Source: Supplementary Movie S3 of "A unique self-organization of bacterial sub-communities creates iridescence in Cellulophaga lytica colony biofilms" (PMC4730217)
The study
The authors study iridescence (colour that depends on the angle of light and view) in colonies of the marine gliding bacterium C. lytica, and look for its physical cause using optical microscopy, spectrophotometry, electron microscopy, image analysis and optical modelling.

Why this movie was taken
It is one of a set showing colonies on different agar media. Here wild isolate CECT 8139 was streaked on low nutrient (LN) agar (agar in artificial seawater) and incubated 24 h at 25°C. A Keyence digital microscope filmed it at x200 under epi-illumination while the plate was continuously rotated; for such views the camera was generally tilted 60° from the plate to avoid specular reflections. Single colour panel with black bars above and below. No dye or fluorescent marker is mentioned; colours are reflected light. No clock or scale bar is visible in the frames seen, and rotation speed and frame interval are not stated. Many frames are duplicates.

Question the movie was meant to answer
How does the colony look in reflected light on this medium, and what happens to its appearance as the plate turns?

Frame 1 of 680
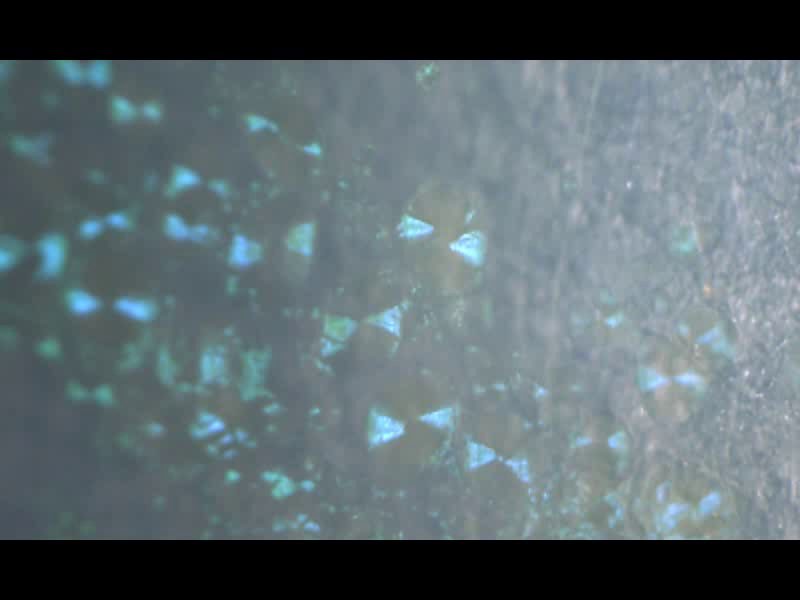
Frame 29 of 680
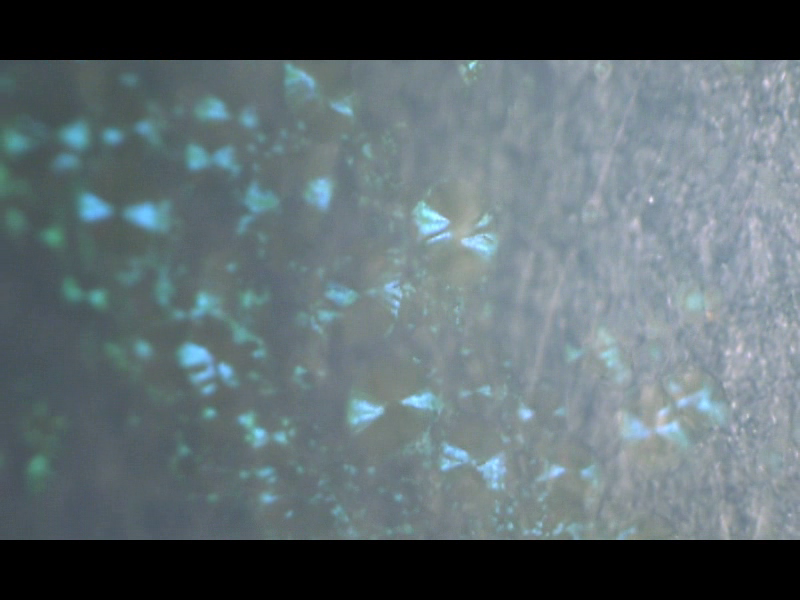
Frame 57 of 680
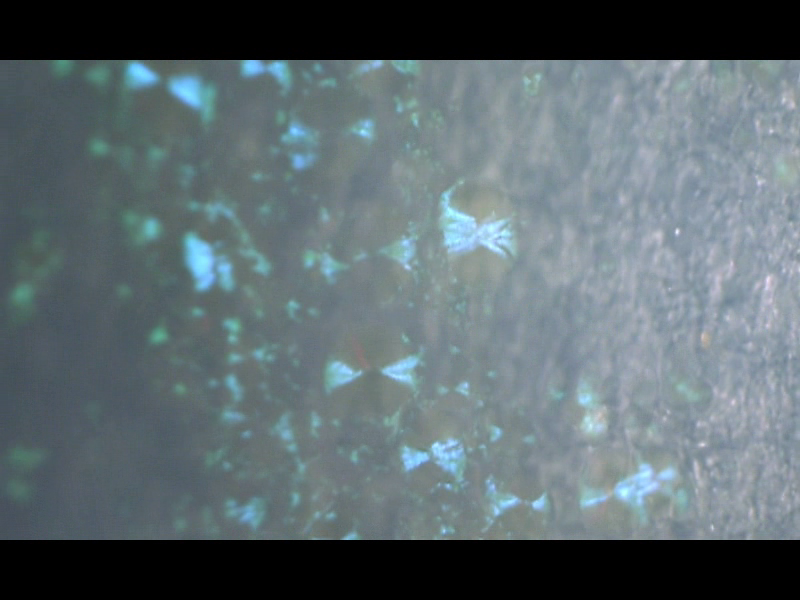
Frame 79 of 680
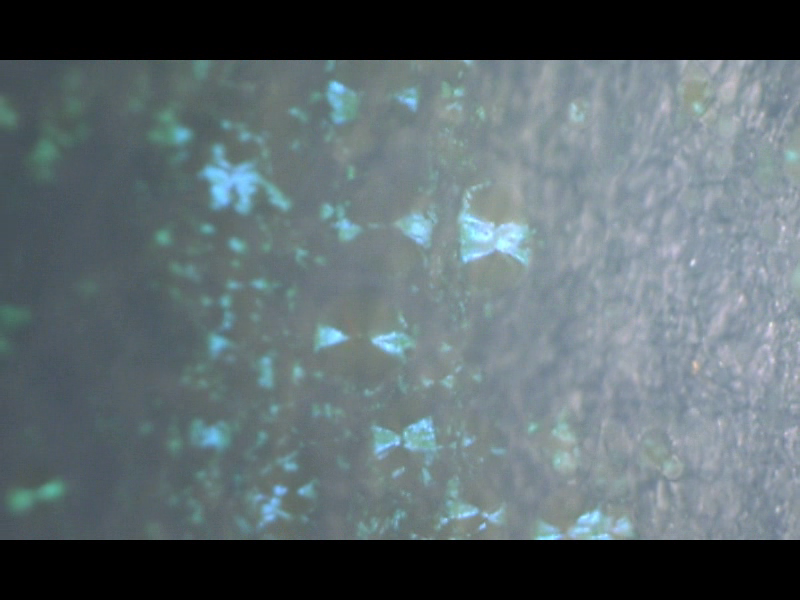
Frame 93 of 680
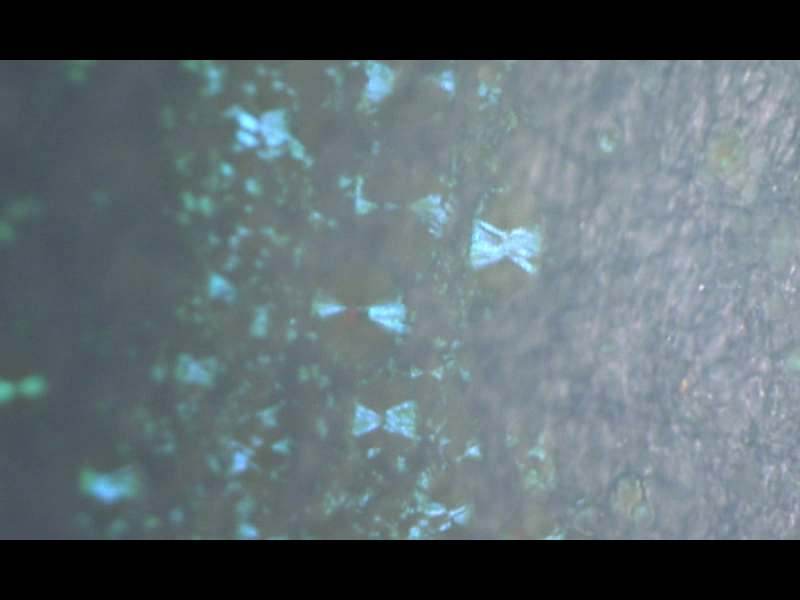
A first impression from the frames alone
The bow-tie lean follows a sawtooth twice per turn, and its snap-back coincides with the lit centre. Seen: the large domain's lean swings against the turn over about frames 57-129 and again over 349-427, then drifts back with the turn (201-321 and 493-679). The clean domain drifts with the turn up to about frame 155 and returns over 167-194; it returns again over 427-504. In both domains the return occurs while the wedges meet. The notes treat these leans as local irregularities. Inference from geometry: a lobe moves with the plate where rod orientation changes quickly around the centre, and backward where it changes slowly. A twice-per-turn sawtooth therefore suggests two opposite, nearly uniform sectors per domain, consistent with an elongated or split core rather than random misfits. The lobe path could be inverted to give the alignment around each centre without resolving cells.

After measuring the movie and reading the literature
Iridescent bow-ties hide paired half-turn swirl centres
As the plate turns, the light "bow-ties" of this shimmering bacterial colony tilt and snap back twice per turn, and decoding the tilt shows that in 3 of 6 patches examined the rod-shaped cells appear to be arranged around two separate half-turn points rather than a single centre.

No image of cells inside these patches exists, so the cell arrangement below is inferred from reflected light. The one cell-level movie on this medium (S8) shows isolated half-turn defects beside a broad swirl, but not a pair.

On low-nutrient agar, C. lytica makes round patches that reflect as bow-ties. The first reader saw the bow-ties lean with the plate, then snap back when the centre lit up. This holds in both named patches. The lean of the large one swings between about +24° and -20° twice in the one filmed turn, and its centre is bright only during the snap-backs. The clean patch does the same with a different phase and less regularly.

Part of the proposed reasoning fails. Rods look the same end for end, so a pixel that lights should light again half a turn later, and it does: correlation 0.90 and 0.86, against about -0.3 at a quarter turn. A twice-per-turn curve is therefore automatic and says nothing about the core.

The suggestion that the curve could be inverted does work. Recording the plate angle at which each pixel lights gives a map of alignment. In the large and clean patches the direction winds once in total, but around two half-turn points 32 and 24 px apart, in patches about 90 px across. A third patch, with weaker data, has a pair 21-22 px apart. That makes 3 of 6 patches examined; the other three are inconclusive, one of them compatible with a single centre. Maps from the two halves of the turn agree to 2.0° and 3.5°, and the departure from a ring is mainly twofold.

The split survives without registration and in random subsets of frames, while simulated single centres sent through the same registration split by only 3-9 px, and at worst 11.4 px without it. Against this, the bright bridge in the clean patch dimmed to 0.11 and 0.34 of ring brightness in two of six subsets, and the patches are only roughly symmetric.

The snap-back is then the moment when the strip and long sides of an oval whorl scatter together. Concentric rather than radial order, and the cause of the split, are untested. Sections on this medium show rod direction changing within the film, so the map covers only the layer that scatters.

The paper prints leaning bow-ties in Fig. 1d without comment and models tilted domains. The nearest paper opened describes C. lytica domains about a hundred microns wide with random orientation. Half-integer defects are known in other bacteria. What is new is the paired core inside single iridescent patches.

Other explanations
1. Single +1 centre with local misfits ("local irregularities"): predicts false splits of at most 11.4 px in simulation and usually a dim midpoint (0.04-0.54 after registration). Contradicted for A, B, C (21-32 px). Not excluded for D (12.5 px, midpoint 0.03). E (dark centre, unstable points) and F (half-turn correlation 0.56) undecided. Probability 0.1 for A/B.
2. Tracking or oblique-view artefact: centres were hand-seeded. The split persists without registration, in subsets and in separate half-turns; the band through A's centre is visible in raw crops at frames 57-105 and 349-407. Probability 0.05.
3. Domes or tilted facets rather than rod alignment: one-sided light on a tilted facet should light it once per turn, yet pixels light again at 180° (0.90/0.86 without registration). Light from both sides is not strictly excluded, and surface height was not measured. Probability 0.07.
4. Layers of different orientation: TEM on LN (Dataset S5B) shows lengthwise rods beside end-on rods in a film a few micrometres thick. The map describes only the layer that scatters; this limits the reading.
5. Rearrangement during filming: unlikely for A and B, since half-turn maps agree.

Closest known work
Nearest opened: PMC12376047 (passages): C. lytica PlyA2 monoculture has aligned domains about a hundred microns wide with random in-plane orientation; coculture is radial; a 90° in-plane rotation is used to test alignment. Same species and optics. Left as new: the alignment inside single domains, with two half-turn points in 3 of 6.
PMC7276552 (opened, passages): Flavobacterium IR1, local hexagonal order, no long-range orientation; no defect map in passages read.
PMC10425352 (opened, keyword search): C. lytica biofilms; no match for vortex, defect or domain.
PMC3531331 (opened, keyword search): iridescence survey; no relevant match.
PMC6180060 (abstract only): E. coli microcolonies as active nematic, +/-1/2 pairs, tangential boundary. Same defect kind, different system.
PMC11135144 (abstract only): defects in multilayer swarms.
PMC11754464 (abstract only): defects and layer formation in Myxococcus.
PMC8767198 (abstract only): calculated cell alignment and defect positions in a disc.
That a confined +1 whorl divides into two +1/2 points is established nematic physics (from knowledge).

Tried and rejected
Whole-field defect counting: 144 positive and 150 negative points, mostly noise in unlit background; not used. A refined six-domain run returned nothing, replaced by a check. D, E and F not counted as pairs: D has a dark centre (0.03) and a 12.5 px split near the false-split limit; E has a dark centre (0.07), incomplete coverage and points that move with smoothing; F has half-turn correlation 0.56. S8: most structure-tensor defects vanish with smoothing; a +1/2 near (390,545) and a -1/2 near (1065,665) persist in all four frames at all three smoothings, and a close +/- pair near (490,100) in most, so no pair of +1/2 points is shown. Absolute length: the Fig. 1d bar and the supplement's image areas disagree, so distances stay in pixels.

